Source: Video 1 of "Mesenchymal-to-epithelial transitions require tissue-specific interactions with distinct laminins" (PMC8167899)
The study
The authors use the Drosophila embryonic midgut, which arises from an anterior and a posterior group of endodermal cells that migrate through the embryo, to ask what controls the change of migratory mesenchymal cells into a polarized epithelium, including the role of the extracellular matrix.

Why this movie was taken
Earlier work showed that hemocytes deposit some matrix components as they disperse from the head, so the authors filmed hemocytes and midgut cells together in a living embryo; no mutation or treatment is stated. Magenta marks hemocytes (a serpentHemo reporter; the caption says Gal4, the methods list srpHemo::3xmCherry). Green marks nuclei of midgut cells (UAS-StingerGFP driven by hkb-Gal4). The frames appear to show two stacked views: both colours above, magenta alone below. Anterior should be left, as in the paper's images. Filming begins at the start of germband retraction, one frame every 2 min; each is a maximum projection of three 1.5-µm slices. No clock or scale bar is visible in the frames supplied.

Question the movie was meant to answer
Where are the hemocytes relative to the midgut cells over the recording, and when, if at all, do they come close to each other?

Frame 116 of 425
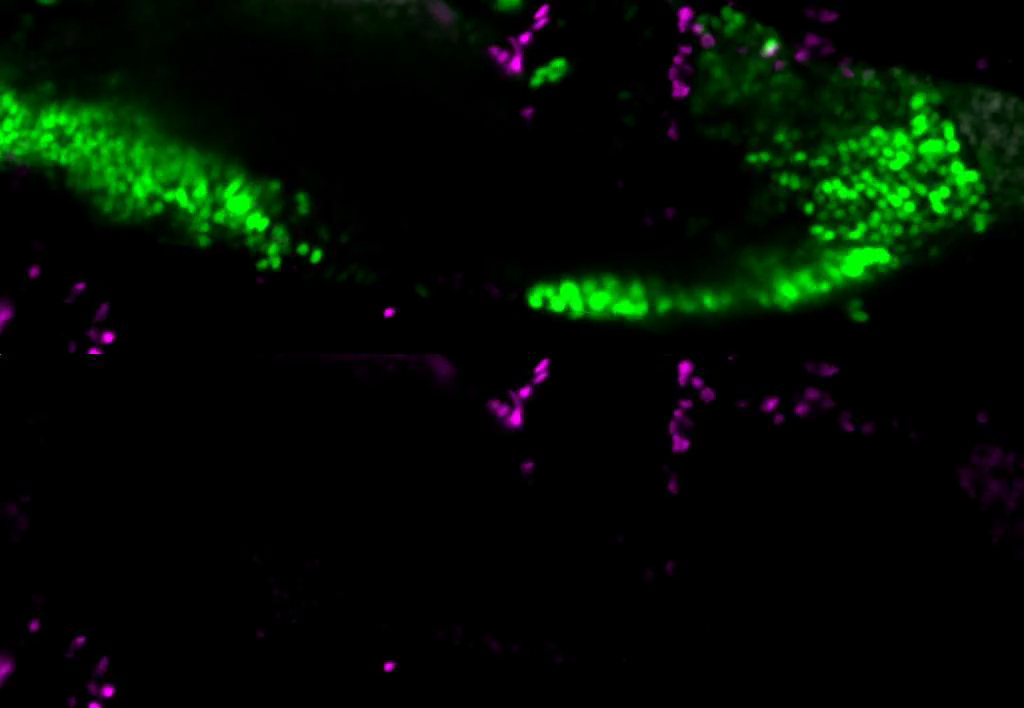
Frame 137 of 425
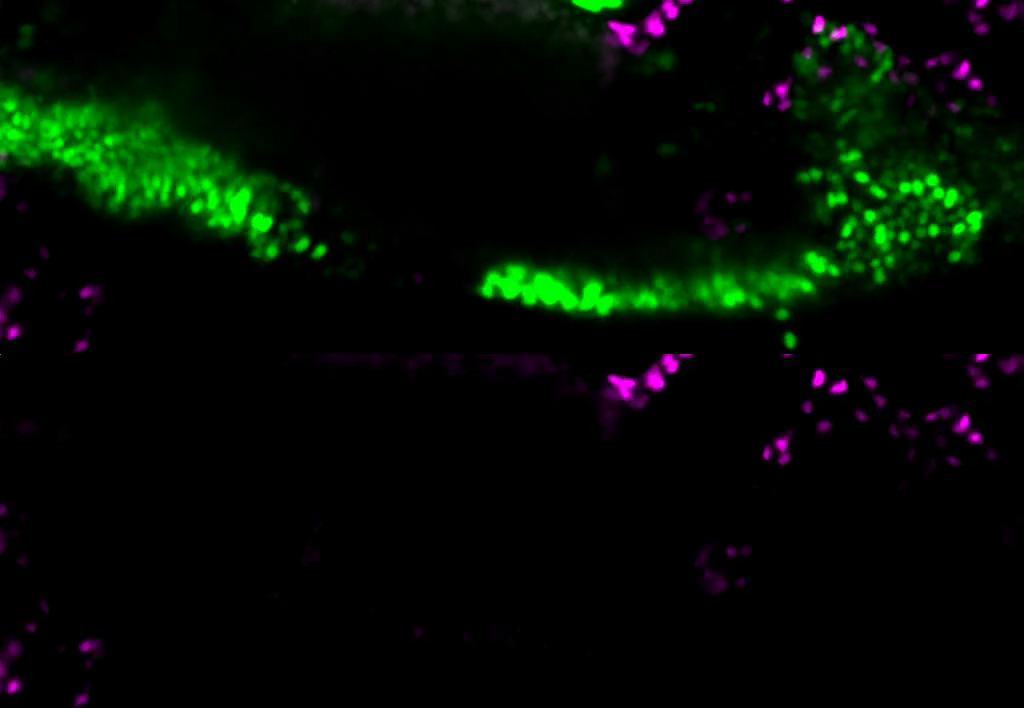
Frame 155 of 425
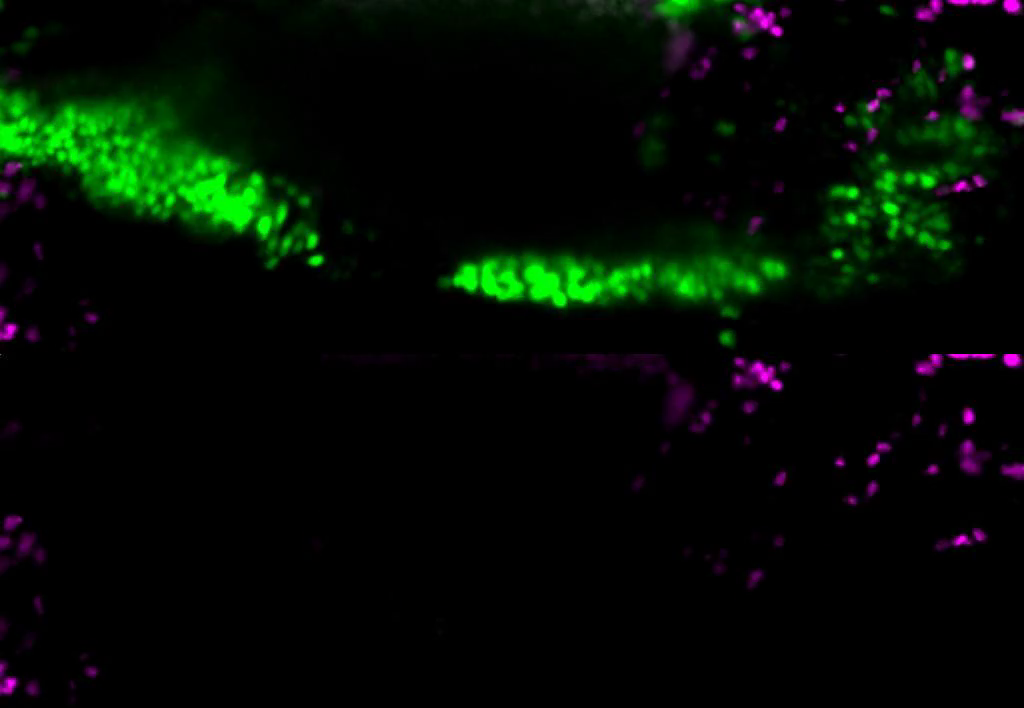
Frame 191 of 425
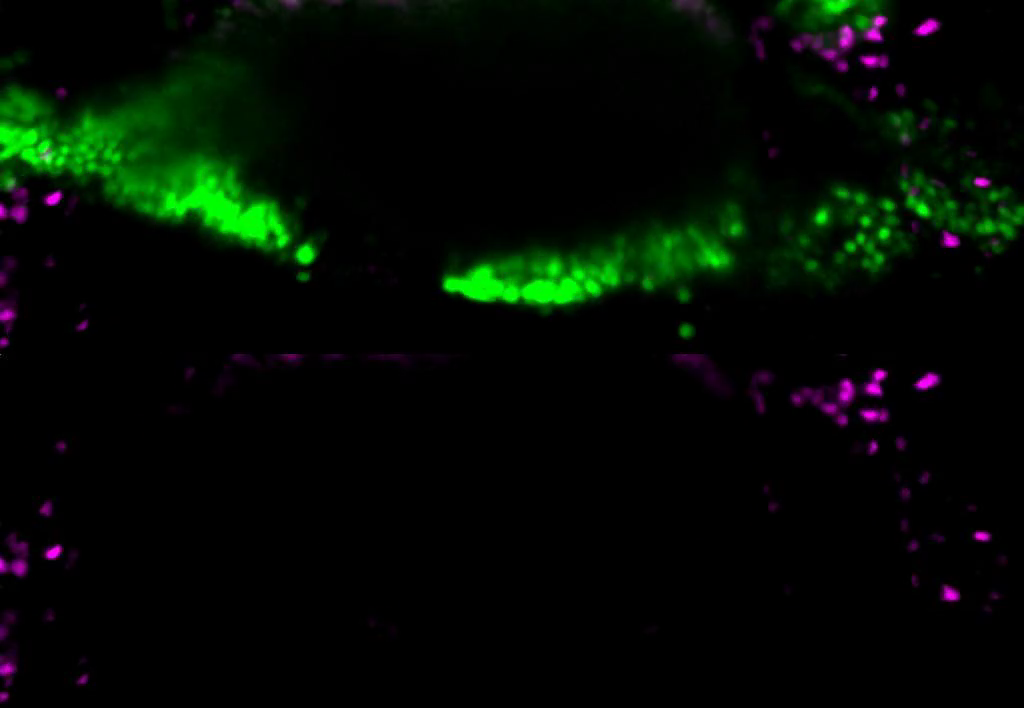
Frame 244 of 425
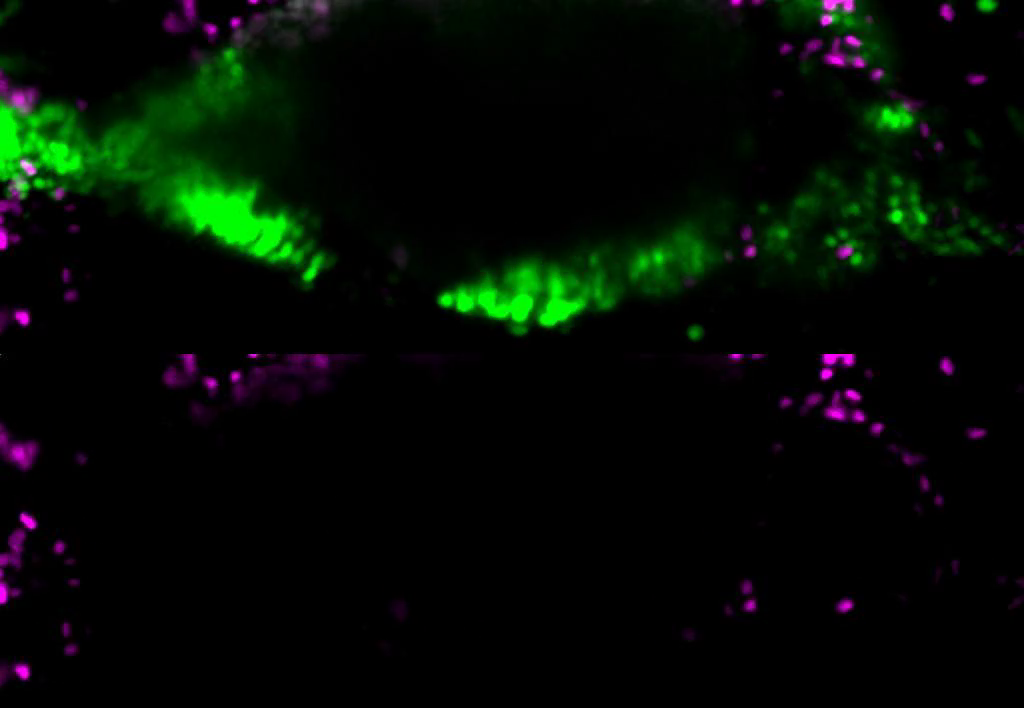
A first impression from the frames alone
A StingerGFP nucleus outside the strand moves headward faster than the migrating front, so tissue transport may explain much of the 'migration'. Seen: two isolated nuclei appear beneath the base of the strand around frames 109-116, clearly off it by frame 137. From frame 116 to 155 they move headward about one and a half times as far as the front (by eye). They keep an almost constant distance from the strand's trailing end and settle by about frames 181-191, when retraction is ending. The front has already stopped shortly after frame 155. One nucleus is lost by frame 205; the other stays put and fades by about frame 302. Inference: if these cells sit in underlying mesoderm, ectoderm or nerve cord, the ventral posterior germband is itself moving headward. A U-shaped band that shortens from a fixed head end carries its dorsal limb tailward and its ventral limb headward. That weakens note 2, which took opposite movements at the two ends as evidence against transport. During the slow phase the front could be stationary or even slipping back relative to its substrate. The nuclei might belong to an hkb-expressing neural lineage (hkb is known in some neuroblasts), or be stray endoderm tethered to the strand, which would remove the argument.

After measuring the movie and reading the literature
Ventral tissue also moves headward beneath migrating gut cells
Two labelled nuclei just outside the rear of the migrating gut strand travel headward about 1.5 times as far as its front, but in this one embryo small landmarks nearer the head move more slowly than the front, so tissue transport probably carries part of the migration and not all of it.

As the Drosophila germband retracts, the posterior midgut extends headward as a strand of endoderm. The first reader saw nuclei outside the strand outrun its front and suspected that tissue transport explains much of the migration. The decisive test, labelled mesoderm or ectoderm under the strand, cannot be run on these movies. Cause is therefore inferred.

The nuclei are real (2 of 2, one movie). From frame 116 to 155 they move 135 and 127 px while the front moves 86. Repeated images (119 distinct among 425) do not affect the ratios, and the frame does not drift. The front stops by about frame 155; the lower nucleus continues until about 184. The upper one merges with the strand by frame 201, so it may be endoderm. Neither is identified, though hkb is known in neuroblast lineages.

The interpretation holds in part. Automatic re-tracking found 11 off-strand tracks in frames 84-144, all headward and faster toward the tail (r = -0.96). Two are the rear nuclei, on which the correlation leans, and some of the rest are repeats of one spot. The nine ahead of the front move 2.6-4.7 px per step, each slower than the front at the same time. A rear landmark therefore cannot stand for the tissue under the front. Four landmarks predict about 5 px per step there, against 7.1 observed; dropping any one gives 4.7-5.2. The strand also closes on a spot ahead from 87 to 9 px. So the slow-phase front is probably carried in part, but not stationary on its surroundings.

Several results went against a stronger reading. In frames 1-48 the front outpaces the ventral patch in 3 of 3 intervals, although one nearby spot keeps pace with it, so the onset is not shown to be transport alone. One hemocyte briefly moved tailward. After frame 137 the strand lags the nuclei (-44 vs -65 and -54 px), which may be slip or out-of-plane bending.

The paper uses this movie only to place hemocytes. Its speeds restore overall displacement, so they are not substrate-relative; laminin B1 mutants keep about 80% of wild-type speed, for which transport is one untested reason. The nearest precedent takes segment A4 as the position caudal visceral mesoderm reaches without migrating over visceral mesoderm. What remains new is a live estimate beside the midgut strand, in one embryo; the other five movies have no view beneath it.

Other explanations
1) Stray endoderm carried by the strand (0.25 for both; about 0.5 for the upper alone). For: co-moves with the strand until frame 137, and the upper nucleus merges with it (1 of 2). Against: the lower stays apart, and both outrun the strand above in frames 137-176 (-102 and -87 vs about -67 px).
2) Nerve-cord cells of an hkb lineage (about 0.35 for the lower; this is an identity and is compatible with the main explanation). For: hkb is reported in 8 neuroblast lineages including NB4-2/RP2 (PMC11055905). Against: no marker, one pair and no segmental series.
3) Independently migrating cells such as caudal visceral mesoderm, or dim hemocytes for the magenta spots. For: such cells move headward at this stage (PMC3174947). Against: the lower nucleus stops when the strand does. Not excluded for the dim spots.
4) Stage drift or repeated frames: excluded.
5) Rotation or out-of-plane bending: not excluded for the excess after frame 137, nor for front speed in frames 1-48, when the front is rounding the bend.

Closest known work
PMC3174947 (opened, passages): nearest. Uses A4, the position caudal visceral mesoderm reaches without moving over visceral mesoderm, as the zero for active migration. Same idea of correcting displacement; differs in cell type and has no live tissue speeds. What is left as new: a live estimate of tissue motion beside the midgut strand, n = 1.
PMC4557277 (opened, passages): same midgut tracking method; no substrate-relative speed in passages read.
PMC4365492 (opened, passages): normalises the midgut gap to visceral mesoderm extent in fixed embryos and checks retraction timing.
PMC9281564 (opened, passages): review; ICPs and AMPs are carried by PMECs; no germband transport in passages read.
PMC11055905 (opened, passages): hkb in neuroblast lineages; bears on identity only.
PMC4636290 (opening only): endoderm-germband coupling in extension, an earlier movement.

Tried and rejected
Rear nuclei as a direct substrate reference for the front: rejected, since landmark speed falls toward the head. My first reading of the onset as mostly transport: withdrawn, since the front is faster than the patch in 3 of 3 intervals. Stationary or back-slipping front in the slow phase: not supported before frame 141. Texture correlation of the faint ventral band: mostly consistent at x 700-760 before frame 50, with 1 outlier there (+35 px at x 700, frame 16); poor at x 480. Conversion to µm: no scale bar. Stray cells in Videos 3 and 4 as substrate markers: identity unknown, behaviour conflicting.

